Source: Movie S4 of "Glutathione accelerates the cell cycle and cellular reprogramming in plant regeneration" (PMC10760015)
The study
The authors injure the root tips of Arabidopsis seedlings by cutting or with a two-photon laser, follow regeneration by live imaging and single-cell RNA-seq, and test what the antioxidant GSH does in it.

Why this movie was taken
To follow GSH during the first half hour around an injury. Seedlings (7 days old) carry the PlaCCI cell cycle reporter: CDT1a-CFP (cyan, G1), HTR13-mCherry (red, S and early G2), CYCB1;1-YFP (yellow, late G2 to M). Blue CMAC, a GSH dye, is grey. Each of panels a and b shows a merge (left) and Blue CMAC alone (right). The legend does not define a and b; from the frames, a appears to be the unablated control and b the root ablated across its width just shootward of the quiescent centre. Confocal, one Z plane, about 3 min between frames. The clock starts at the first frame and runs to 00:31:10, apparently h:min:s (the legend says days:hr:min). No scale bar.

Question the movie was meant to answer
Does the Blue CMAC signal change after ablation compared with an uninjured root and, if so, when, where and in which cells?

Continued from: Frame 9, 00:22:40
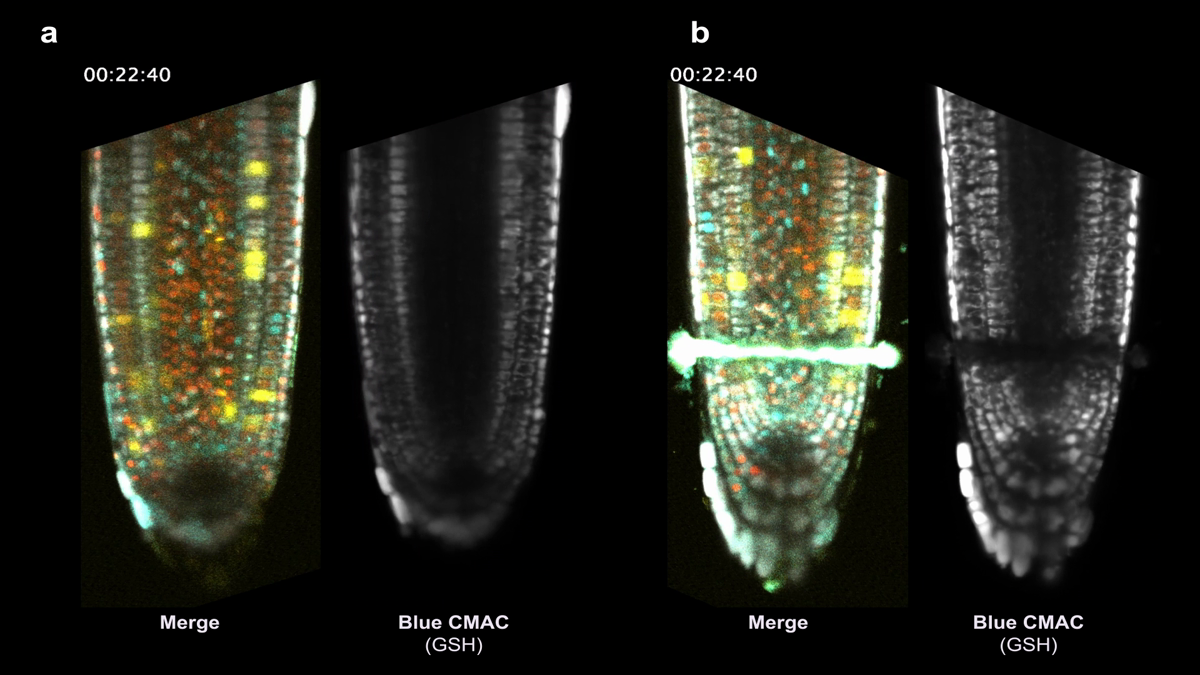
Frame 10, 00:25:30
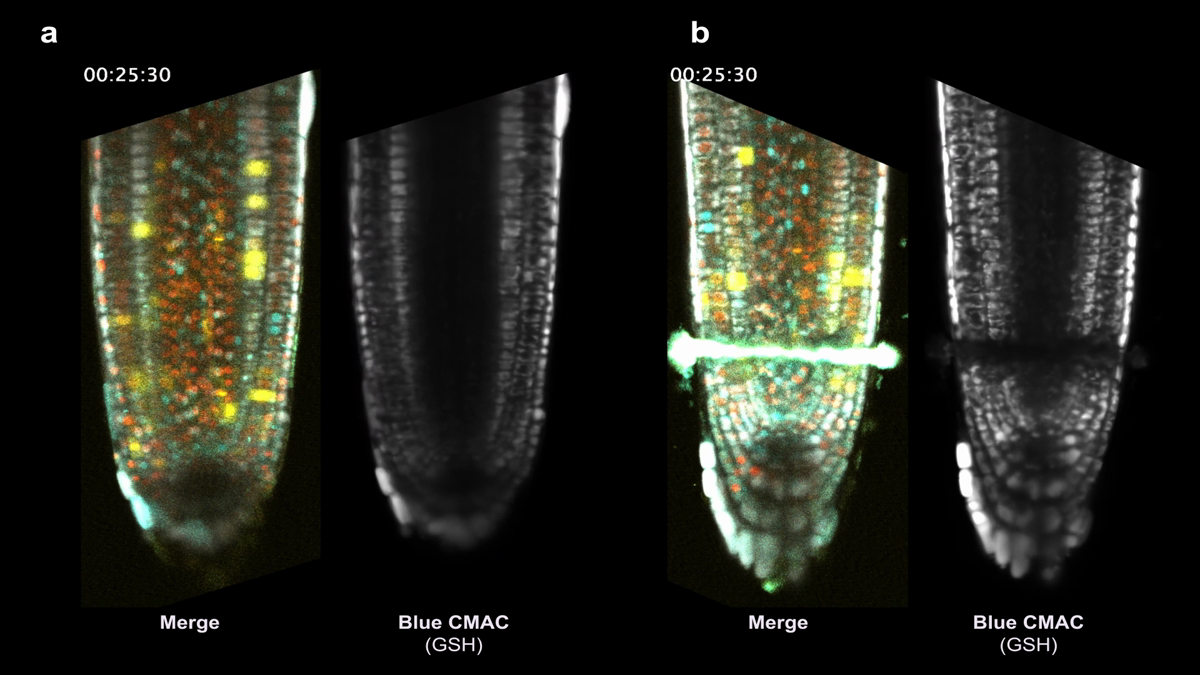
A cell close to the wound has now lost its CYCB1;1, so the injury is not holding all its G2 or M neighbours in place. It is the more rootward of two bright cells in an outer file of b, a few tiers shootward of the cut. Its labelled area had begun to shrink three minutes ago and is now nearly empty, while the other cell, which has brightened since the ablation, stays strong. This selective loss fits cyclin B destruction at mitotic exit. HTR13 signal remains within its outline, a clear spot with a fainter one beside it, possibly daughter nuclei, but no division is clearly resolved. Local damage or a focus shift could also remove CYCB1;1, though nearby cells show no collapse. It weakens the idea of a uniform local delay but does not rule out slower progression. The outer-file cell just rootward of the cut is still gaining CYCB1;1.

In a, the cell near the QC that was fading has finished losing its CYCB1;1, while its neighbour and the newly bright stele-edge cell persist.

Blue CMAC stays raised in the isolated tip, with the ground tissue cup bright and a diffuse signal in the stele, though it is starting to slip in the stele closest to the cut. The stele of a remains dim.

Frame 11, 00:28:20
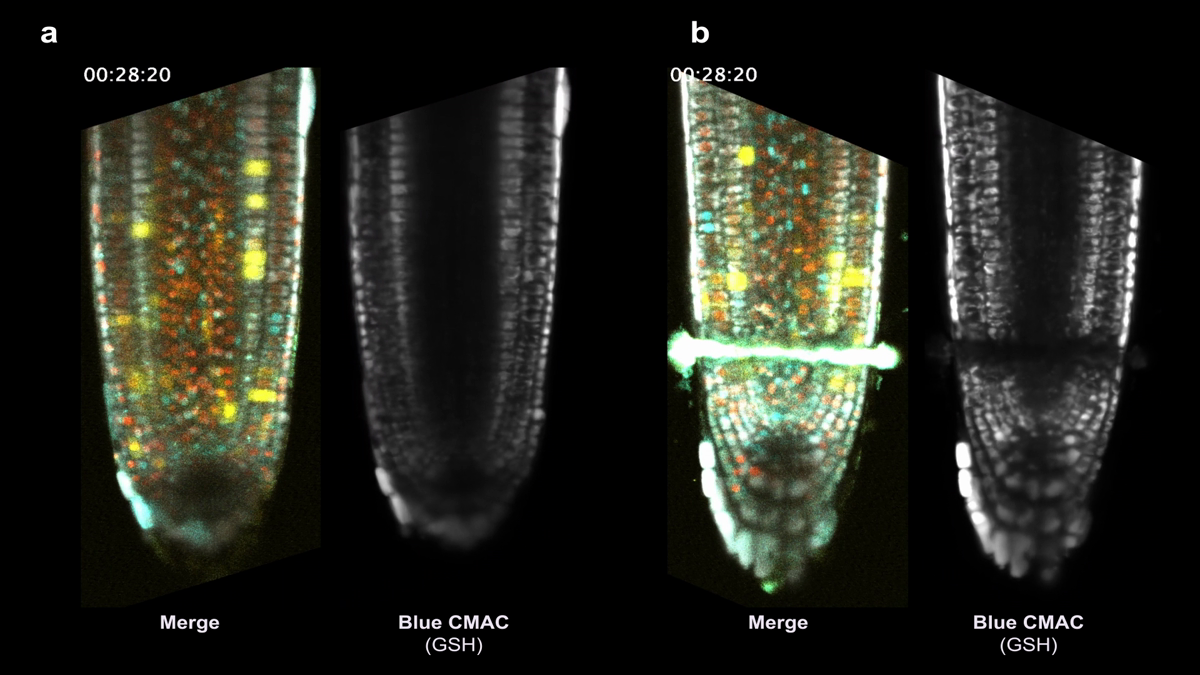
The injured root keeps its GSH distribution over this interval, with only a slow ebb. Nearly 25 minutes after ablation, Blue CMAC remains raised in the ground tissue cup and, more weakly, in the stele between cut and QC, where it is still about 1.4 to 1.6 times its start except right beside the cut. The stele shootward is almost back to its starting level, and that of a has drifted up by about 20%. With cells beside the burn still holding dye and distinct nuclei, the raised signal in the tip looks like a retained pool rather than a brief pulse. It remains unclear whether the pool came from transport, local conjugation or early leakage.

The outer-file cell that lost CYCB1;1 near the wound has not regained it, which makes a momentary focus shift less likely. HTR13 signal persists there, compatible with chromatin inherited by daughters after mitotic exit, but no daughter pair can be assigned and CDT1a does not clearly mark a new G1 state. The bright cell beside it and the newly labelled cell just rootward of the cut keep their CYCB1;1, as do the main ones in a, so no coordinated cell cycle response to the injury is visible.

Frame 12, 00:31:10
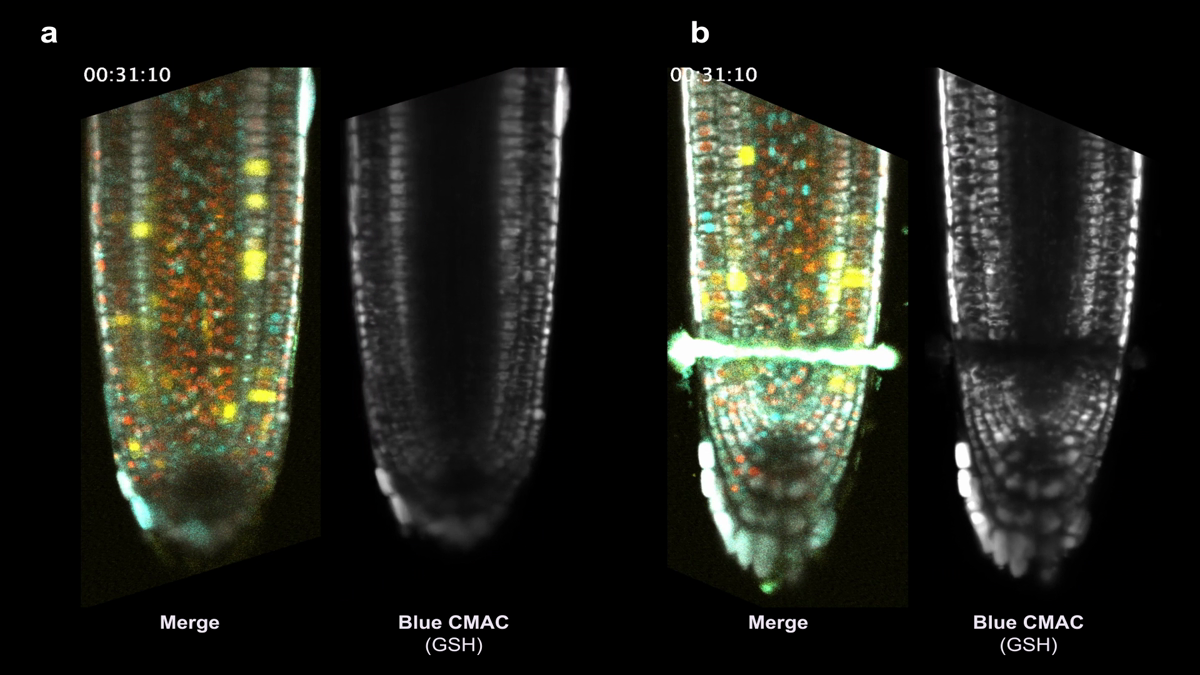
The injured root ends the half hour with Blue CMAC still raised between cut and QC, bright in the ground tissue cup and weaker in the stele, with no new rise or spread. The stele there remains about 1.4 to 1.55 times its start, slightly below its peak, while the shootward stele is within about 10% of its own over most of its length. The stele of a has crept up by roughly 15 to 30%. The movie therefore shows a step present in the first frame after ablation, at first on both sides of the cut, that lasts only in the isolated tip. The stele rise is the firmest part, since focus sharpened the ground tissue cup and dye loading in a has slowly raised its ground tissue as well. Transport from ground tissue, local conjugation and early capture of leaked dye remain open, and one plane of one root per condition, displaced by the injury, cannot separate them.

The main CYCB1;1 cells persist in both roots, and those beside the wound show no resolved division. The outer-file cell just rootward of the cut is now clearly CYCB1;1-positive, but a stele-edge cell of a gained the marker too. The GSH shift thus precedes any coordinated cell cycle response visible here, which fits an early role in regeneration, but this movie does not test causation.

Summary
The root meristem is a set of asynchronously cycling cell files around the QC. At the start (00:00:00 to 00:02:50), Blue CMAC, a readout of GSH conjugation, was strong in the epidermis and lateral root cap, moderate in the ground tissue and weak in the stele.

Between 00:02:50 and 00:05:40, the laser destroyed a band across root b, leaving the QC in an isolated tip. Blue CMAC in the stele between cut and QC had already reached about 1.6 times its start at 00:05:40, and the ground tissue there was up by about a quarter. At 00:08:30, a haze lay on both sides of the cut and roughly doubled the signal in the stele just shootward. That side then cleared to near its start by the end, while the isolated stele stayed at about 1.4 to 1.6 times. The stele of a rose only slowly, by about 15 to 30% over the half hour.

The cell cycle continued in both roots. Single cells lost CYCB1;1, as expected at mitotic exit (from 00:02:50 in a, from 00:22:40 in b), and others gained it, though no daughters were resolved. No coordinated cell cycle response appeared.

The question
Yes, the Blue CMAC signal changes after ablation, but the movie answers only partly. A step is clear in the first frame after injury, 00:05:40, compared with b at 00:00:00, when the stele of a is flat. It is two-sided and probably includes released dye at 00:08:30, and is then sustained only in the isolated tip to 00:31:10: diffuse in the stele, and about 20 to 40% in the ground tissue at the end, against about 10 to 20% from slow dye loading in comparable files of a. Loading cannot explain the sudden step. Exact cell types, and whether the signal reflects GSH transport, local conjugation, transferase activity, better dye entry or captured leakage, remain unresolved. There is one plane of one root per condition, and the injury moved different stele nuclei into view, so some of the change may be optical. The shootward stele, which shifted too but returned to near baseline, argues against a purely optical cause.

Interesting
1. Root b seems to advance more slowly after injury. Shootward tissue enters view at the same pace in both roots up to 00:05:40, then steadily in a but about 40% more slowly in b from 00:08:30 on. Wounding may rapidly restrain elongation beyond the meristem. The slowing is clear, but its cause is uncertain, because stage drift could do this. Fixed surface beads and tracked elongation-zone cells, with mock-ablated roots, would test it.

2. A cell in an outer file just rootward of the cut gains CYCB1;1, faintly from about 00:14:10, clearly from 00:17:00 and up to 00:31:10, while the tissue around it does not. It could be entering late G2, or responding to DNA damage, which is known to induce CYCB1;1. A stele-edge cell near the QC of the uninjured root also gains CYCB1;1, so ordinary cycling may suffice. The gain is fairly certain, an injury cause is not; focus could contribute. Z-stacks, spectral imaging and *sog1* mutants would help.

3. The dark zone near the QC stays the darkest part of the tip but is not inert: from 00:08:30 its Blue CMAC is about 1.4 to 1.7 times its start, and the columella brightens with it. The response may therefore reach past the QC, or a tilted plane may let in brighter neighbours. QC cells are described as highly oxidised, with a low ratio of reduced to oxidised glutathione (PMC7697393), or may take up dye poorly. A ratiometric roGFP redox sensor, GSH assays and a QC marker could separate these.

